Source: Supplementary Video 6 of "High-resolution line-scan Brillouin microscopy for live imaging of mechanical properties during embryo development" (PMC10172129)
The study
The authors build a microscope that maps the Brillouin shift, a frequency change of scattered light related to the elastic properties of the sample, one line at a time with near-infrared (780 nm) light. It also takes light-sheet (SPIM) fluorescence images. They try it on living fruit fly, ascidian and mouse embryos.

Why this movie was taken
It tests the method on a light-sensitive sample, a live preimplantation mouse embryo filmed from the late 8-cell stage for about 46 h. Left: SPIM, membranes red (Myr-Palm-iRFP), nuclei blue (H2B-mCherry). Right: Brillouin shift (BS) map, colour scale 3.50 GHz (dark) to 3.95 GHz (bright yellow). Both show a single plane from a 3D volume. Illumination and detection are at 90°. Volumes took about 13 to 16 min each, roughly every 75 to 90 min; the imaged volume was enlarged after the first 26 h. The clock appears to be h:min. Scale bars 30 µm.

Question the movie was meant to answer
What happens to a mouse embryo imaged repeatedly in this way, and how is the Brillouin shift distributed in it over time?

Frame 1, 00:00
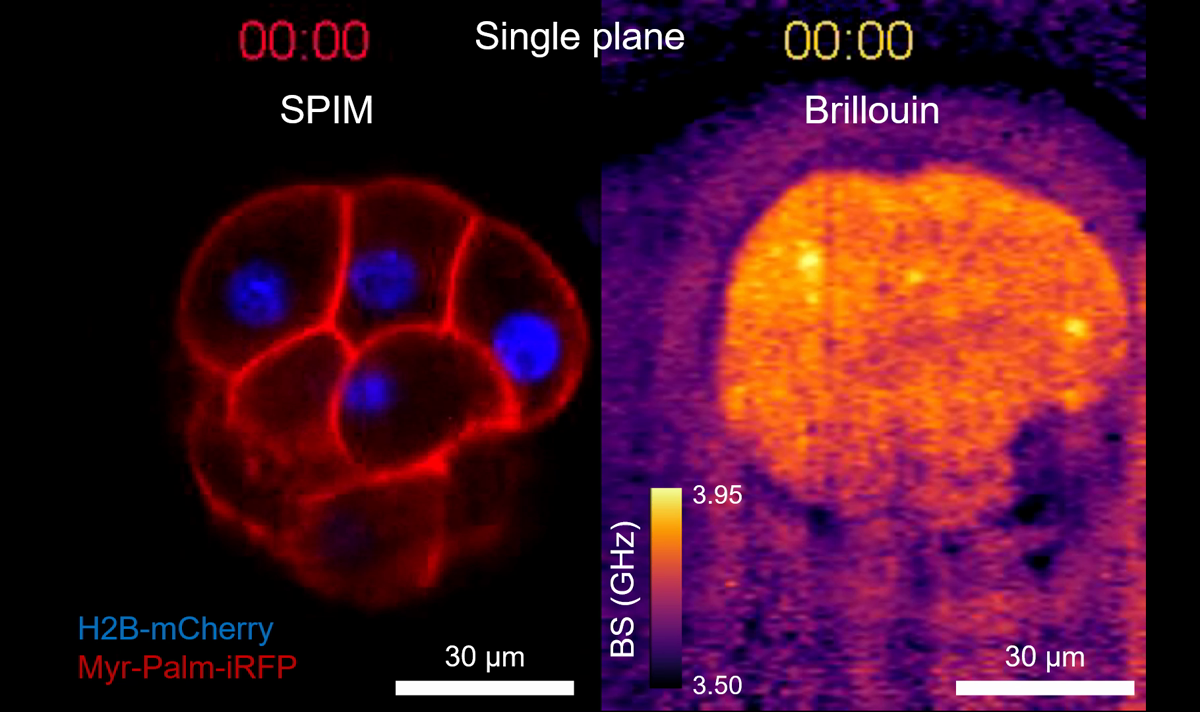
A preimplantation mouse embryo is a small cluster of blastomeres inside a glycoprotein coat, the zona pellucida. From the 8-cell stage, E-cadherin adhesion and actomyosin tension normally compact and polarise the cells. Outer cells then become trophectoderm, which pumps in fluid to form the blastocoel, and inner cells form the inner cell mass. The experiment asks whether this programme survives repeated near-infrared exposure and how the Brillouin shift is distributed as the embryo develops. The shift reflects high-frequency longitudinal elasticity, but also water content and density, so it is not a direct readout of cortical stiffness.

The embryo is now a solid cluster without a cavity. This plane cuts only five or six nuclei, but a maximum projection of the same recording holds at least twelve, so most cells have probably already entered the 16-cell round. Myr-Palm-iRFP shows blastomeres pressed along broad, flat contacts, while some bulging outer surfaces suggest incomplete compaction in this plane. Rounded H2B-mCherry nuclei indicate interphase in the cells seen here. The blastomeres have a fairly uniform, high shift, about 0.2 GHz above the surrounding layer, probably perivitelline fluid and zona. Small spots of higher shift fall within nuclei and are probably nucleoli, which have a higher shift than nucleoplasm or cytoplasm in HeLa cells [PMC8816383]. The deepest cells are blurred and their shift fades towards background, so signal loss with depth probably explains this rather than softer cytoplasm.

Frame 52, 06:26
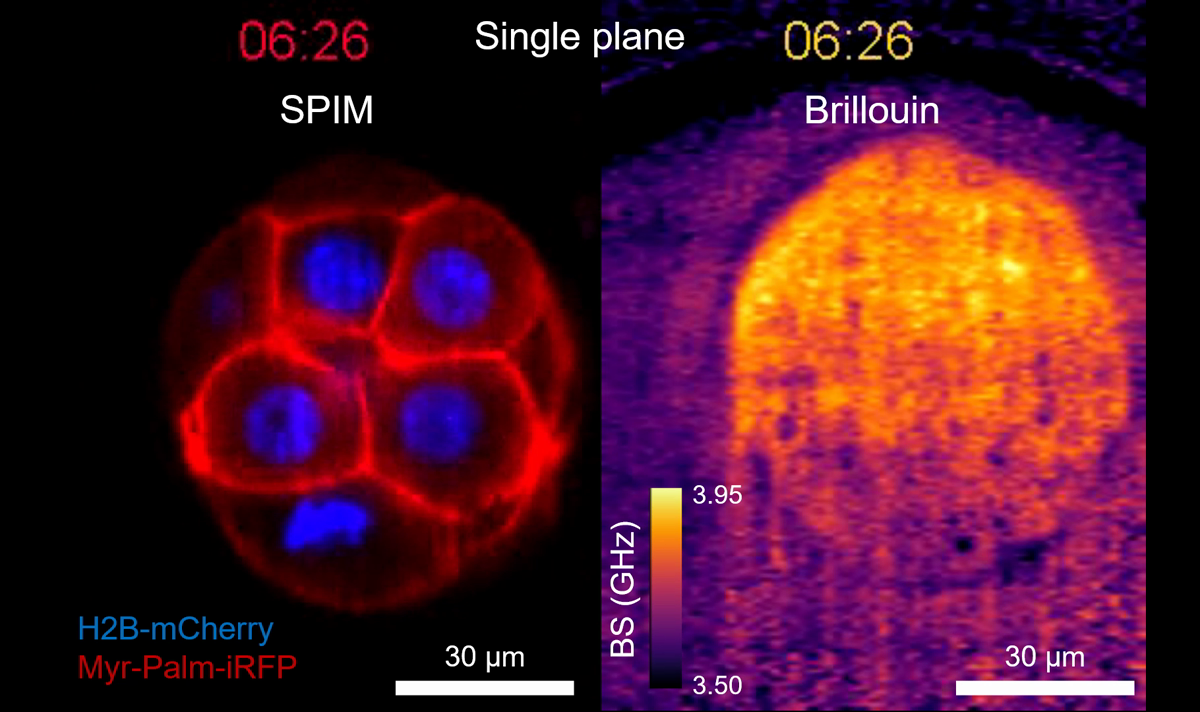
The embryo smooths its outline and continues through the cell cycle. By 02:34 the notch between blastomeres has closed in this plane and the cluster looks nearly spherical. At 03:51 one near-side blastomere bulges out again, then flattens back by 05:09. A maximum projection shows a small, bright nucleus in that bulge which enlarges over the next hour or so, suggesting a cell that has just divided. E-cadherin adhesion and actomyosin tension at the free surface probably flatten outer faces, while division briefly opposes this; a single plane cannot exclude some rotation.

By 06:26, H2B-mCherry marks a compact, irregular bar of chromatin in the deepest blastomere, which held a rounded nucleus at 05:09. This suggests prometaphase or metaphase, while the other sharply seen nuclei remain in interphase, so divisions are asynchronous. Cell profiles have also rearranged since about 04:00, but one plane cannot separate division from rotation or cells shifting through it.

The shift remains high in the near half and fades with depth, so the mitotic cell's mechanics cannot be read. Scattered low-shift specks could be vesicles or poor spectral fits. There is still no blastocoel.

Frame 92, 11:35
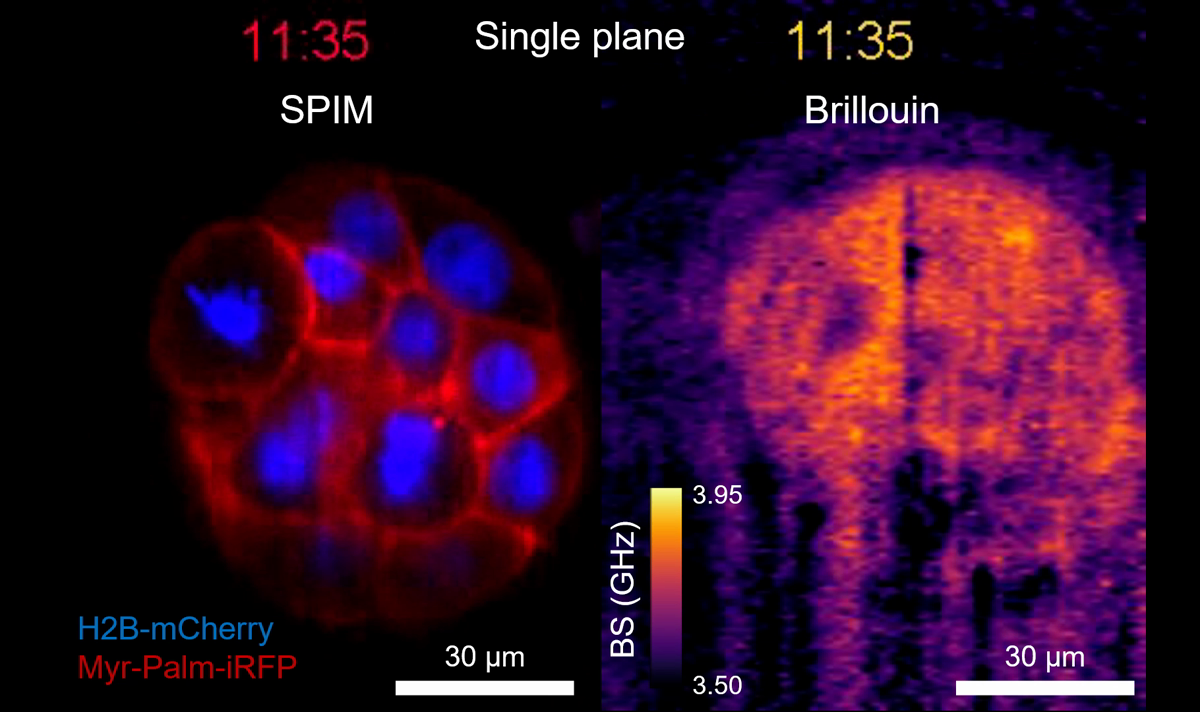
The embryo is cleaving asynchronously, probably from 16 toward 32 cells. By 11:35 this plane holds about ten H2B-mCherry nuclei in mostly smaller cells, up from five or six, and a maximum projection shows at least twenty by 10:18. Embryo size changes little, so cytoplasm is being partitioned without growth.

Mitosis locally opposes compaction. At 07:43 a cell with a chromatin plate rounds up and bulges from the surface, and at 11:35 another does the same, its chromosome arms still projecting (prometaphase or early metaphase). That rounded cell is probably an outer 16-cell-stage blastomere. A deeper cell also has bar-like chromatin. One small cell appears enclosed by neighbours, possibly an inner cell, though one plane cannot prove this.

The shift dips at 07:43-09:00, recovers at 10:18 and dips again at 11:35. The surroundings move the same way and the contrast between cells and surroundings stays near 0.2 GHz, so this is mainly a shared offset rather than a stiffness trend. A low-shift patch at 11:35 lies on the mitotic cell's inner side, but does not clearly match its chromosomes. No blastocoel has formed.

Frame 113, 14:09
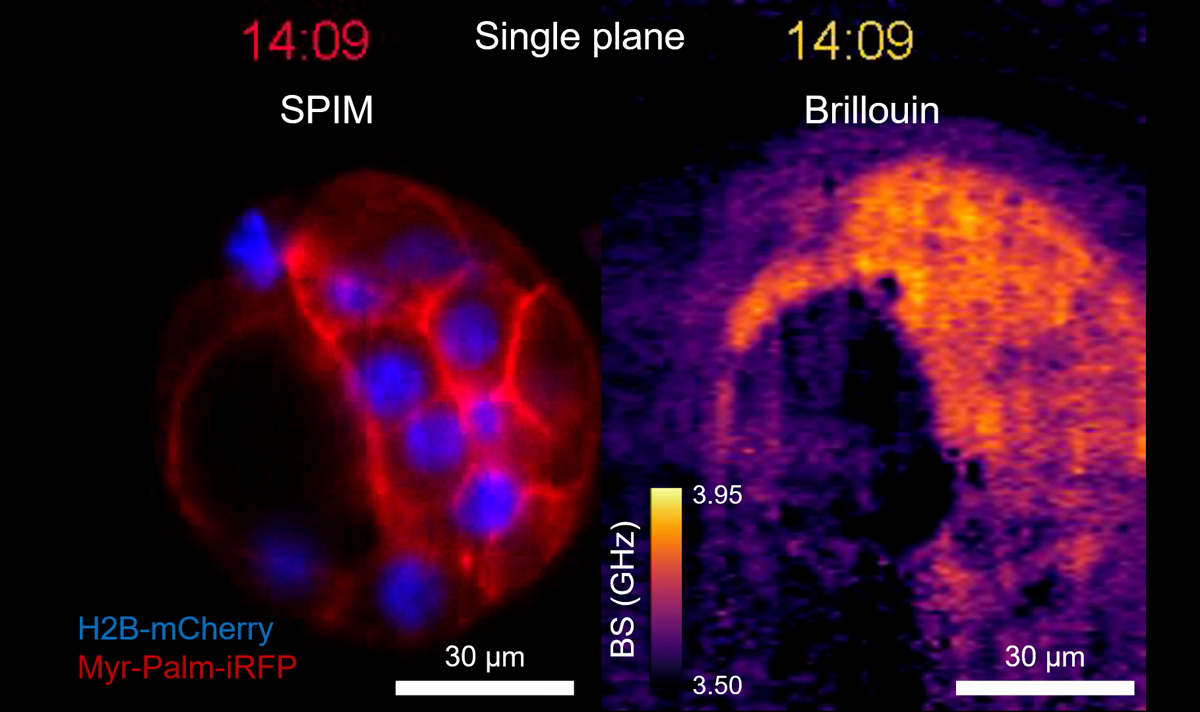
The embryo has begun cavitating. At 12:52 only a small dark gap lies among its deep cells, but by 14:09 Myr-Palm-iRFP outlines a smooth cavity about 26 × 36 µm across, with cells crowded on one side. This is probably the early blastocoel. In mouse embryos, trophectoderm Na+/K+-ATPase builds an osmotic gradient, water follows, and several fluid pockets coalesce into one lumen [PMC6912163], while tight junctions retain the fluid. The thin outer wall fits stretched trophectoderm; total size barely changes, so fluid has mainly displaced cells.

The cavity's shift falls to that of the outside fluid, as expected for watery contents, while neighbouring cells and the near wall stay high. The black zone at 12:52 overlaps cells, so failed fits or shadowing probably exaggerate it.

The bulging mitotic cell no longer protrudes, and another outer cell forms a metaphase plate at 12:52. Compact, angular chromatin lies at the surface at 14:09, where the nearest nucleus was smooth at 12:52. It could be mitotic or pyknotic. A maximum projection shows a separate round, compact body beside it that was already visible at 00:00, a better candidate for a polar body.

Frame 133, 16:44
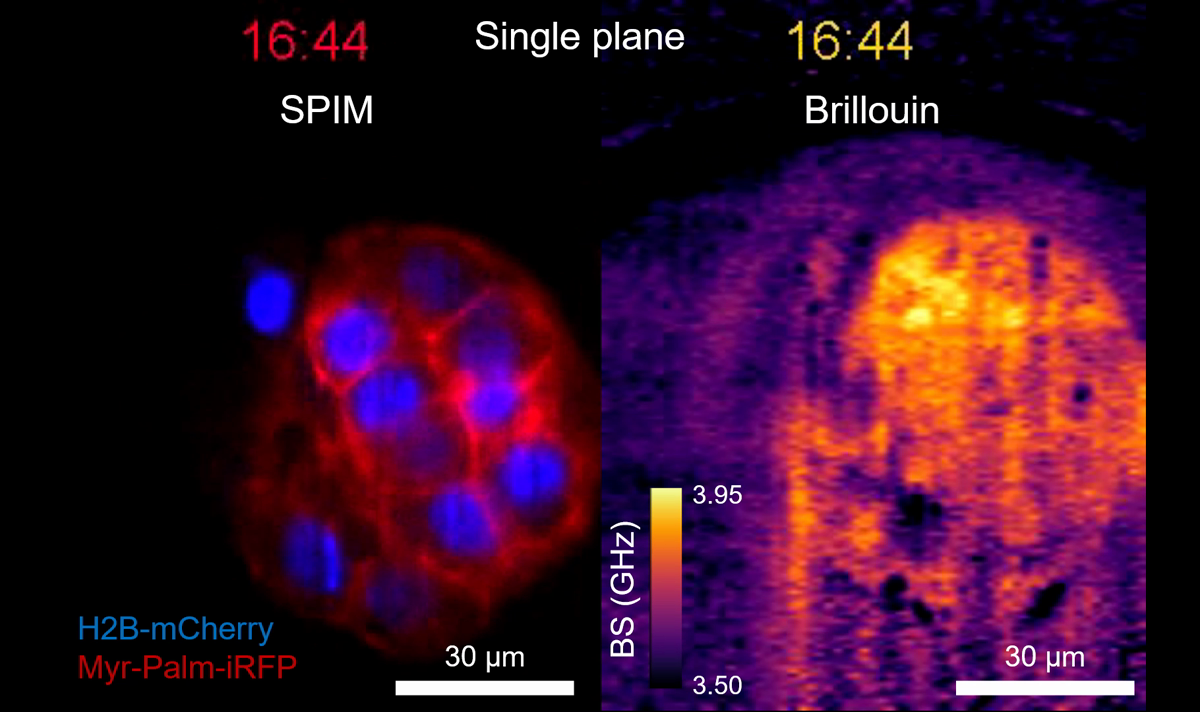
The blastocoel grows, then collapses. By 15:27 the cavity has widened and its wall thinned, with the remaining cells pushed into a crescent, as continued fluid transport would do. By 16:44 no large lumen remains in this plane: the cells have drawn together into a cluster, apart from small dim gaps on the former cavity side, and have shrunk away from their old boundary there. A maximum projection contracts too, so fluid loss explains this better than rotation. In mouse blastocysts, pressure can breach trophectoderm junctions, sometimes probably at a dividing cell, and the stretched wall then recoils; the leak itself is not visible here. Whether the embryo refills will help separate a normal pulse from damage.

A faint intermediate-shift band remains where the wall stood, probably the zona. High shift now fills part of the former cavity region, because cells replace watery fluid; the brightest near-side patch could reflect denser contents, but does not prove stiffening.

The compact surface chromatin persists for over two hours and stays outside the retracted cells. A long-standing round body beside it in the projection already provides a polar-body candidate. This one appeared condensed only at 14:09, so a dying or arrested outer cell now seems likelier than mitosis.

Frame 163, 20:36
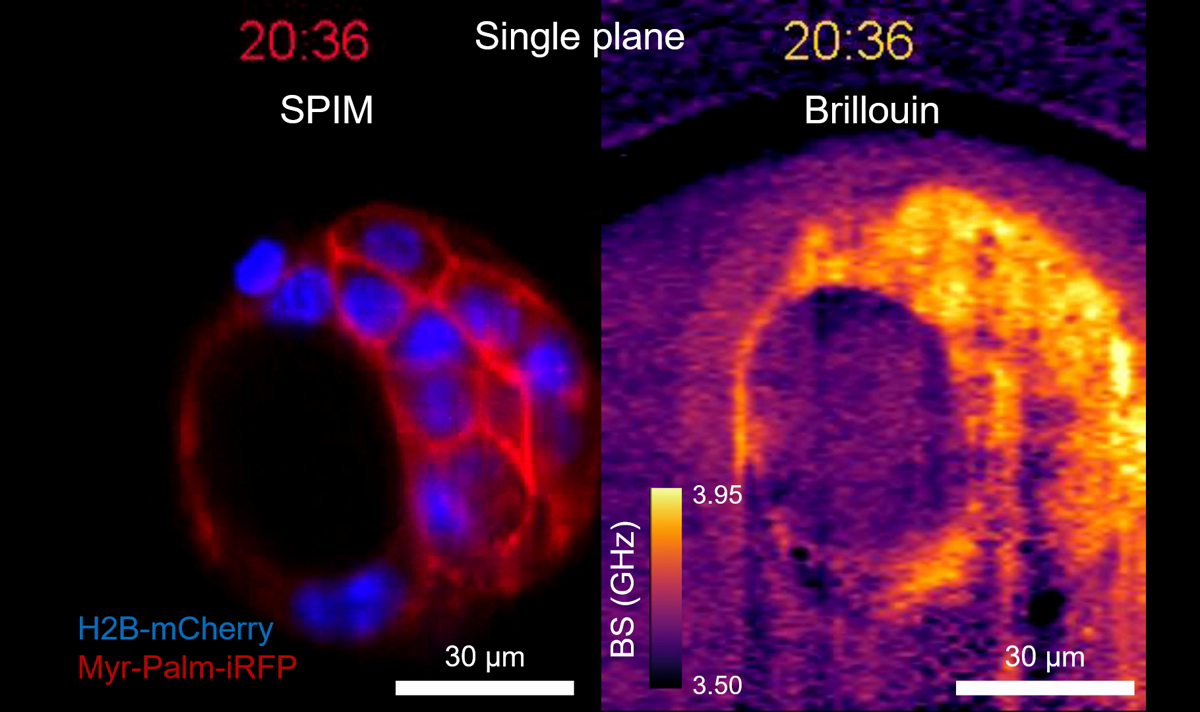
The embryo refills after collapse, which shows that the trophectoderm can still seal and pump. It first shrinks slightly further, from about 70 to 66 µm, into a compact ball without a visible lumen in this plane at 18:01. By 19:18 a cavity about 20 µm wide has opened on the same side, and by 20:36 it measures about 35 × 45 µm. Probably the junctions resealed, ion-driven water entry continued and the outer cells stretched again. This favours a collapse-and-refill pulse, a known behaviour of cultured mouse blastocysts, over lethal damage, though light stress could still have triggered it.

Myr-Palm-iRFP now shows a thin mural wall and a cell crescent. Crescent cells between the outer layer and cavity are probably inner cell mass, but no lineage marker confirms this.

The cavity's shift again resembles the outside fluid. Its wall looks thick and high at 19:18, then thinner and lower; stretching to near the resolution limit would mix in fluid signal, so this does not show softening. The compact chromatin stayed outside while the cells retracted, and the refilled wall now presses against it, supporting an excluded, probably dying cell.

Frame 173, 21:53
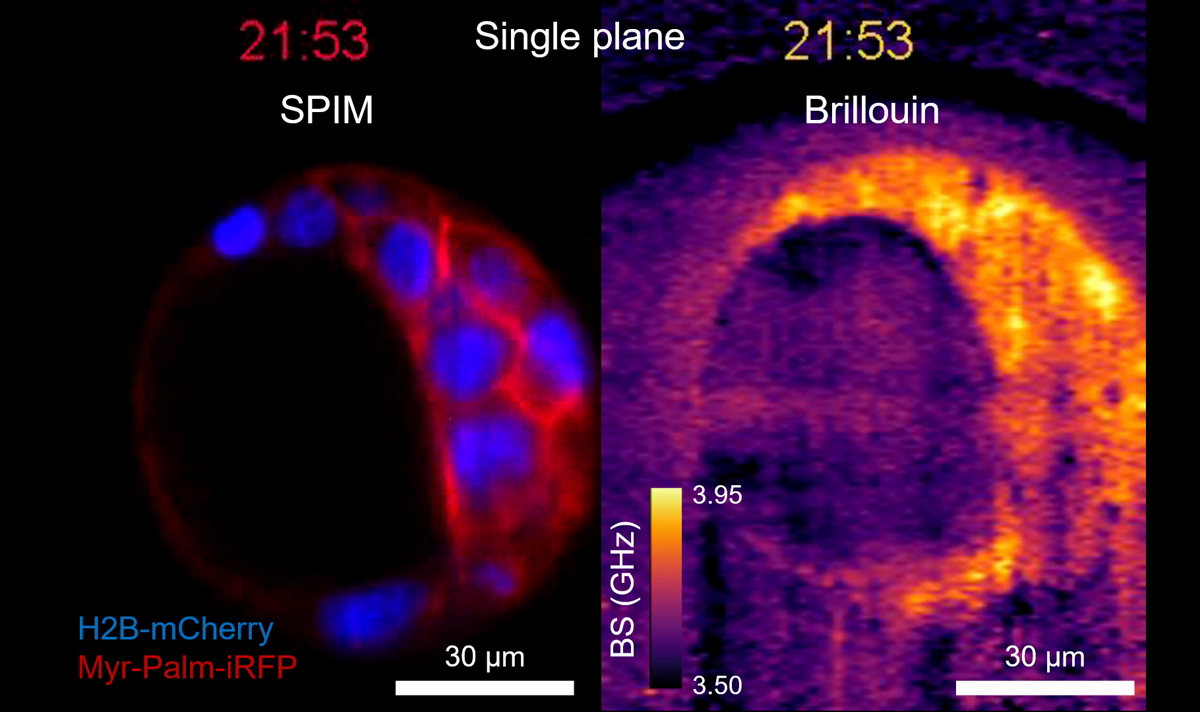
The trophectoderm keeps inflating the blastocoel and now expands the whole embryo, rather than only pushing cells aside. Between 20:36 and 21:53 the cavity grows from about 35 × 48 to 50 × 58 µm, and the outer surface moves outward on the near and cavity sides. Continued ion and water transport through a tight epithelium probably drives this, so the refill looks like sustained recovery.

The mural wall becomes fainter and thinner, and a nucleus at the deep end lies flattened along it, as expected for stretched trophectoderm. The cell crescent also thins, its cavity face nearly straight, consistent with fluid pressure spreading the cells, although a shift in plane could contribute.

The far wall's distinct high-shift line has faded into the intermediate band outside it. Stretching below the resolution limit and pressing against the zona would explain this without softening. The thicker crescent remains high. The compact chromatin now lies flush with the wall, so this plane cannot tell whether it is trapped beneath the zona or within the epithelium.

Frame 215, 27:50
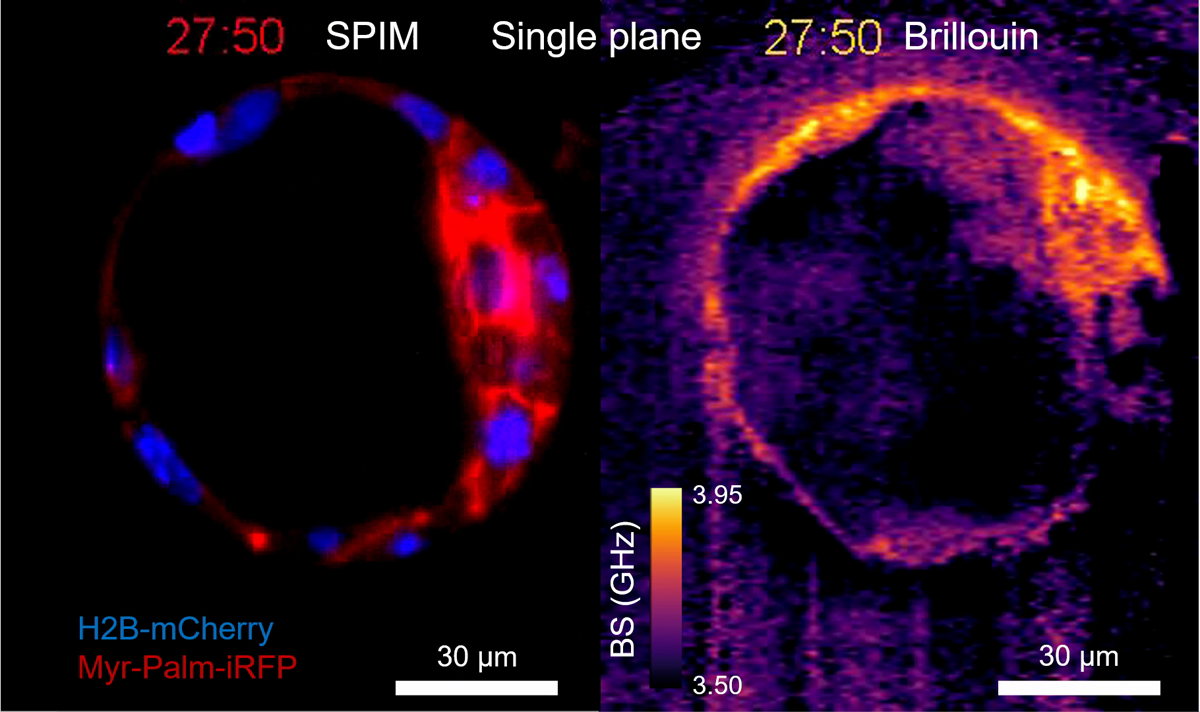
The embryo is becoming an expanded blastocyst, with one brief setback. The far wall has already moved inward about 2-3 µm at 23:10 and about 5 µm by 24:27, where it also looks thicker; by 25:45 it is out again. This partial contraction probably reflects a small leak or a burst of trophectoderm contractility, and its rapid reversal shows pumping continues. An outer crescent cell is in mitosis at 23:10, when the contraction has already begun, so sampling cannot order the two or make division the cause.

By 27:50 the blastocoel spans about 60 × 80 µm. Flattened nuclei now dot a thin mural wall, while a compact cluster, probably inner cell mass with overlying polar trophectoderm, occupies one side. Its brighter Myr-Palm-iRFP follows a change in acquisition, so it need not mean more membrane.

The wall and near half of the cluster keep a high shift against the low-shift cavity. The cluster's deep half goes dark despite containing cells, and an intermediate haze crosses a membrane-free part of the cavity, so neither should be read as mechanics. The compact chromatin persists at the wall, still ambiguous.

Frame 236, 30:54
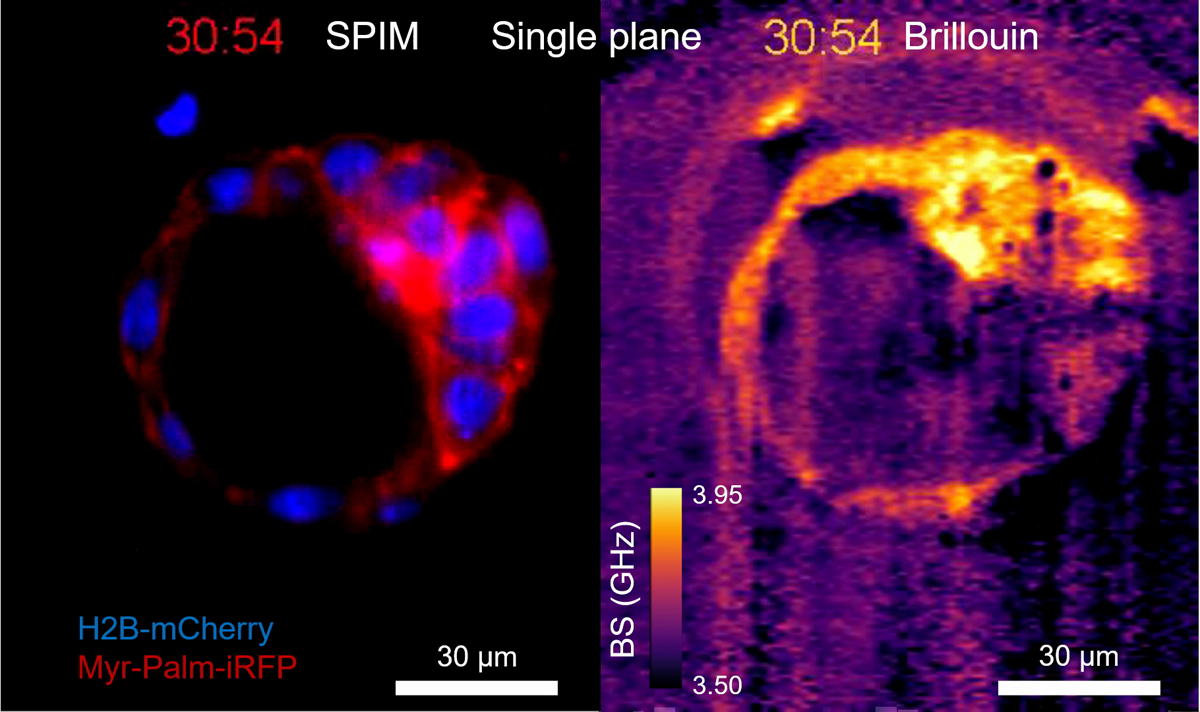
The blastocyst expands further, then partly deflates. At 29:22 it is about 95 µm across, with a very thin mural wall; by 30:54 it measures roughly 80 × 74 µm, and the blastocoel about 50 × 60 µm. Fluid probably escaped through a junctional leak and the stretched trophectoderm recoiled: its wall is thicker, some nuclei are rounder, and the inner cell mass region has gathered into a wedge. The leak itself is not visible.

The recoil settles an earlier ambiguity. The compact chromatin stays near the former boundary, now clear of the embryo, so it lies outside the epithelium. It first appeared condensed at 14:09, separate from a rounder compact body seen from the start in a projection, so an excluded dead cell is likelier than a polar body. It matches a local high-shift spot, while a faint arc at the old boundary is probably the zona.

The shift rises in the wall and cluster, but also by about 0.06 GHz in the cavity and surroundings, so part of this is a global offset; a thicker wall also mixes in less fluid signal. A brightest patch at the cluster's cavity-facing tip lies near compact chromatin, perhaps a condensed or dying cell, but stiffening is not shown.

